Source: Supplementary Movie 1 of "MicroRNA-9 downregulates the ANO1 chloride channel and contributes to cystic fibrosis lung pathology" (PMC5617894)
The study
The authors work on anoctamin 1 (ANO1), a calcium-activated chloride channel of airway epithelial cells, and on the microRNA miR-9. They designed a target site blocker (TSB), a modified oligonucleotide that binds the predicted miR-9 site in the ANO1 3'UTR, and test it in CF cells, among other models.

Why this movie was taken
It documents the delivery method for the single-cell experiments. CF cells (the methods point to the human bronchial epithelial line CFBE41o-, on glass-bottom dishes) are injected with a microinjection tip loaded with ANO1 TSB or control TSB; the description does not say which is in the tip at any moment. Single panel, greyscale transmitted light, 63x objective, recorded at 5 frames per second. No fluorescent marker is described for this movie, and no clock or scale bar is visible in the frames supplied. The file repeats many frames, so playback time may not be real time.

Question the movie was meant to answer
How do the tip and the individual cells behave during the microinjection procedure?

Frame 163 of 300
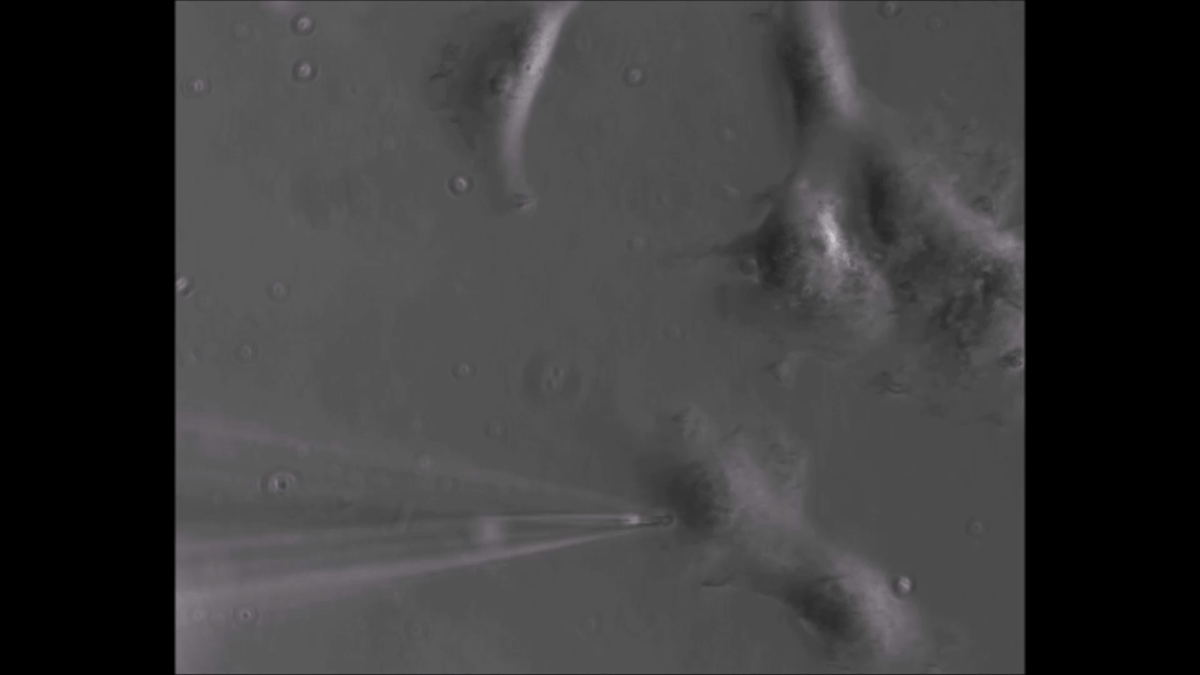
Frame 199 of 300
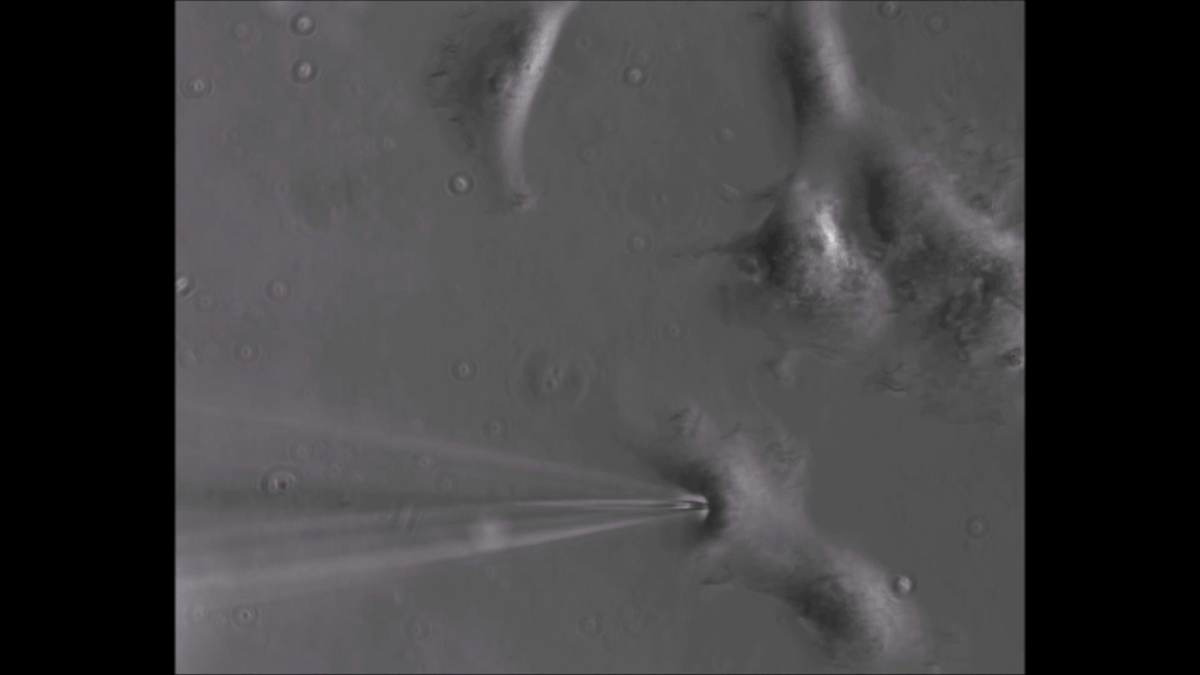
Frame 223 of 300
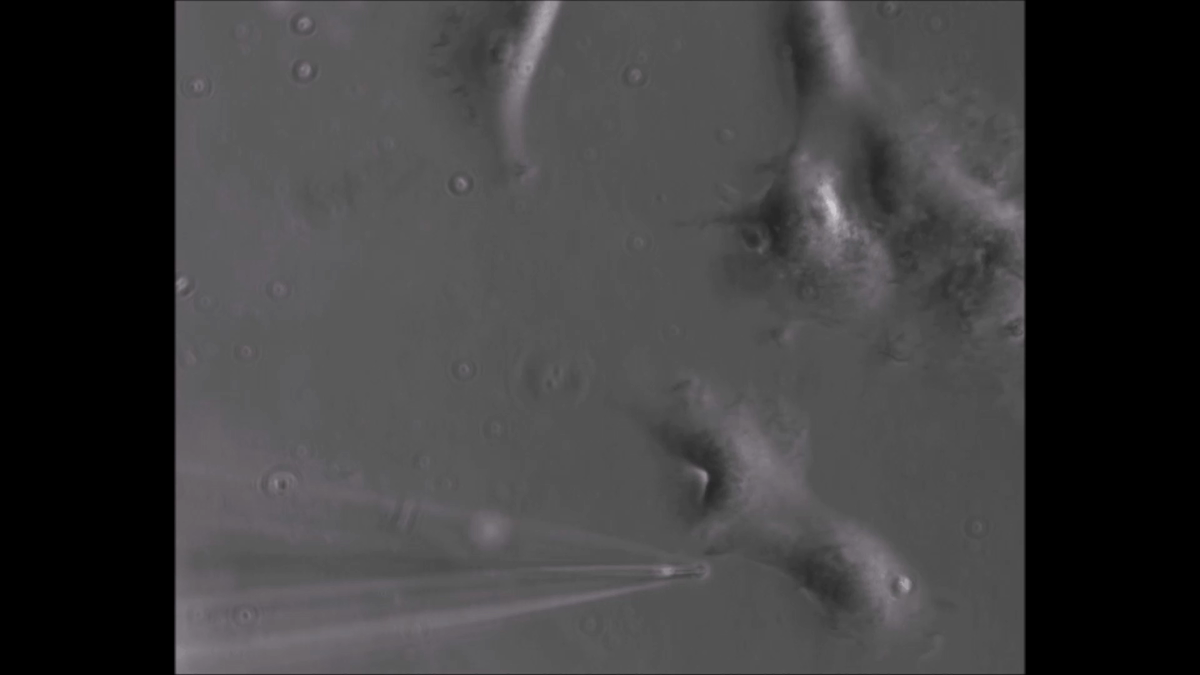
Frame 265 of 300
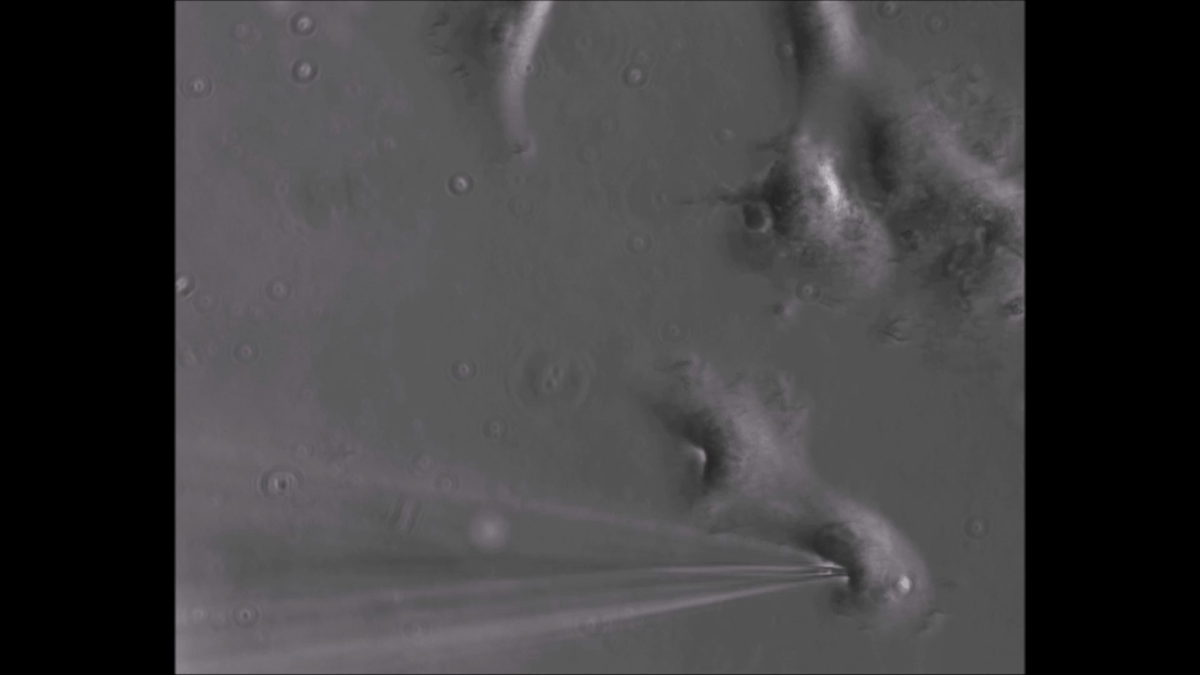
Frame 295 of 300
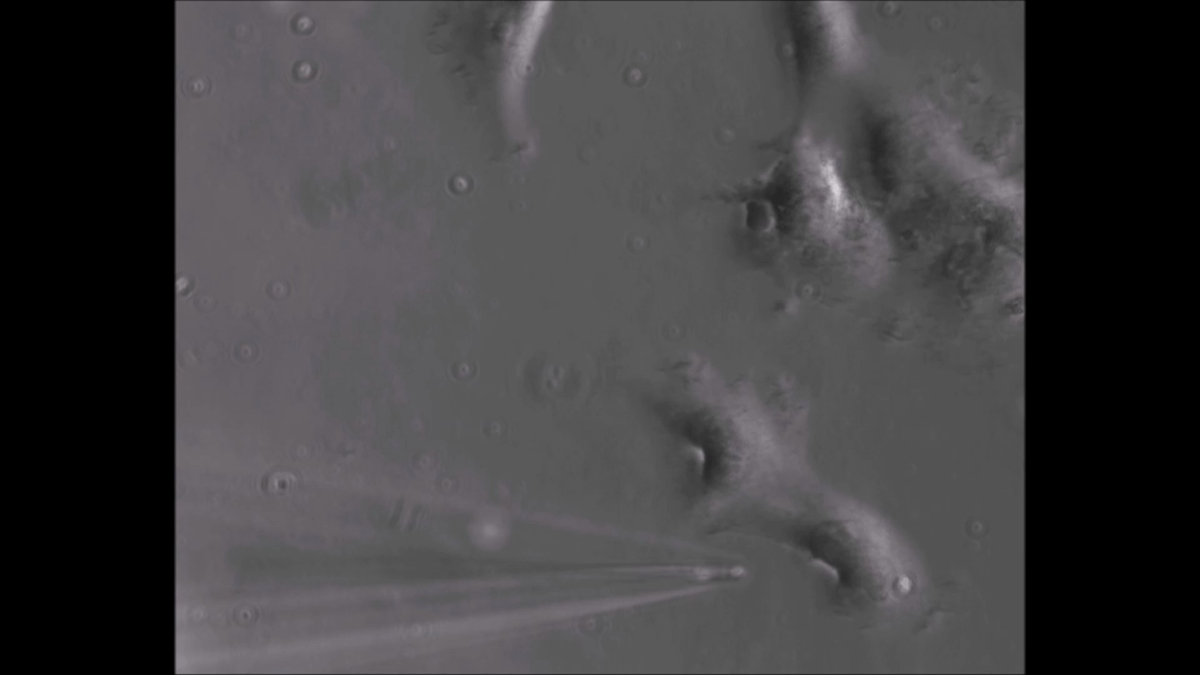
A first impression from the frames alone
Delayed, sustained growth of a probable bleb after the pipette has gone. Seen: after the edge snaps back (frame 121), a small round feature stays nearly constant through about frame 193. It then gains a dark core and bright rim and keeps enlarging to frame 295, with no further contact. It moves with the cell during stage moves, so it is not optical dust. The cell body does not visibly swell. Established: blebs form when membrane detaches from a weakened actin cortex and cytoplasm flows in. Inference: the push or the snapping of stuck membrane probably left a weak patch that gave way only after a lag, so an injected cell can look recovered before its local response starts. The core is dark with bright rims on both sides and looks somewhat angular late on. A vacuole-like swelling or an opening ring of folded membrane therefore remains possible. Growth is firmer than identity.

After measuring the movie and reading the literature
Injected cell grows a dark pocket after withdrawal
In one of three injected cells, a faint round mark beside the spot a glass needle had pushed and tugged turned, after a while, into a dark, bright-rimmed pocket about three times larger in area while the cell edge slowly shrank back; it could be a membrane bulge or a fluid pocket, and blebs on microinjected cells are already described.

What the feature is, and why it grew, cannot be tested here: there is no membrane, actin or volume marker, no z-stack and no touch-only control. What follows is one event, in one of three injected cells.

The needle dents the first cell's edge at frames 97-103. On withdrawal a web of membrane follows the tip and stays behind as a thread. In the angle beneath it lies a pale, roughly round patch that was not visible before the push.

The first reader's observation is real. The movie has 50 distinct images. Registered to the cell body through two stage moves, the patch keeps a height of 17-18 pixels until frame 193. A dark core then appears, and its area rises from 168 to 515 square pixels between frames 205 and 295. The neighbouring cell body keeps the same sharpness, and a bead that seemed to report a focus change is dust on the screen.

Several measurements narrow the claim. The right wall moves with the receding cell edge from the moment the needle leaves, without a pause; only the dark core starts late. Outer width hardly changes after frame 205, so the threefold growth belongs to the core. Other places, a streak in the same cell and the second cell's dent, change as strongly in brightness over the last images, though without forming a ring. Core onset coincides with the push on the second cell. The time base is unknown.

Interior shading has the same sign as in four of four whole cells, which leans towards a raised, cytoplasm-filled bulge. No known vacuole is in view to check that test, so a water-filled pocket or a fold of the stretched web stays possible. A weak cortical patch yielding after a lag is inference.

The two other injected cells show a persistent dent and no ring, but they are followed for about 14 and 4-5 images, no longer than the 14-15-image lag in the first cell. They are not negatives. No other movie can test the finding; Movie 2 shows only fluorescence.

The paper uses this movie to document delivery and mentions no injury or blebs. The nearest paper opened reports that injected fibroblasts made blebs under high pressure, some minutes after injection. Stretch release is also known to give membrane dilations. What is left as new is an image-by-image growth record beside a tugged thread in one cell: a modest caution that an injected cell may still be changing after the needle has gone.

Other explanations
1. Water-filled vacuole-like dilation enclosed by the web or trapped against the glass: about 25%. For: a lumen with a continuous bright rim starting inside a pale patch; PMC4490354 shows water confinement drives such dilations. Against: interior shading has the sign of whole cells, a weak test.
2. Fold or ring of the web opening or thickening passively as the cell edge retracts: about 25%. For: the right wall follows the receding edge from u20 without a lag while the left stays near x=34-38; the outer width changes little after u34. Against: a plain hole should be near medium grey, but the core is about 0.53 of background; it does not by itself explain the darkening at u33-u38.
3. Focus, dust or compression: about 5%. Against: flat body sharpness, movement with the cell through the stage move, steady growth over 16 images.
4. Trigger by the second injection: core onset (u33-34) coincides with the tip pushing cell 2. Compatible with any of 1-2 or a bleb; one coincidence, untestable, though growth continues after the tip leaves.

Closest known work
Nearest: PMC10034491 (opened, passages), microinjection of MEF 3T3 fibroblasts. A cell injected at high pressure made blebs (Fig. 4), and in a survival example two of three injected cells 'formed blebs a few minutes after injection' and did not survive. Same: bleb-like change after the needle has left, in adherent cells. Differs, and what is left as new: an image-by-image growth curve beside a tugged membrane thread in one CF epithelial cell.
PMC4490354 (opened, passages): stretch release makes membrane reservoirs and, where water is confined, vacuole-like dilations. Same: supports the fluid-pocket rival. Differs: whole-cell stretch or osmotic change, membrane marker, no needle.
PMC5709380 and PMC4255193 (abstracts only): bleb mechanics and membrane-cortex detachment by pipette suction. No injection.
PMC5696365 (abstract only): annexins close micron-size membrane holes. No bleb timing.

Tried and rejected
Focus change from a brightening bead: the bead is screen-fixed dust. Fixed-threshold area: inflated by darkening; replaced by a steepest-edge contour. Rim-to-rim width: unstable (9 to 33 px), but reported as evidence that the outer outline grows less than the core. My earlier statement that change is confined to the feature: withdrawn, since other places in cells 1 and 2 change as strongly. My earlier use of cells 2 and 3 as negatives: withdrawn, follow-up too short. A pre-push brightness box was not registered to the cell and is not used. Cell 2 dent intensity box included other bright background and is not used. No physical scale or speed: no reliable scale or clock for this movie.

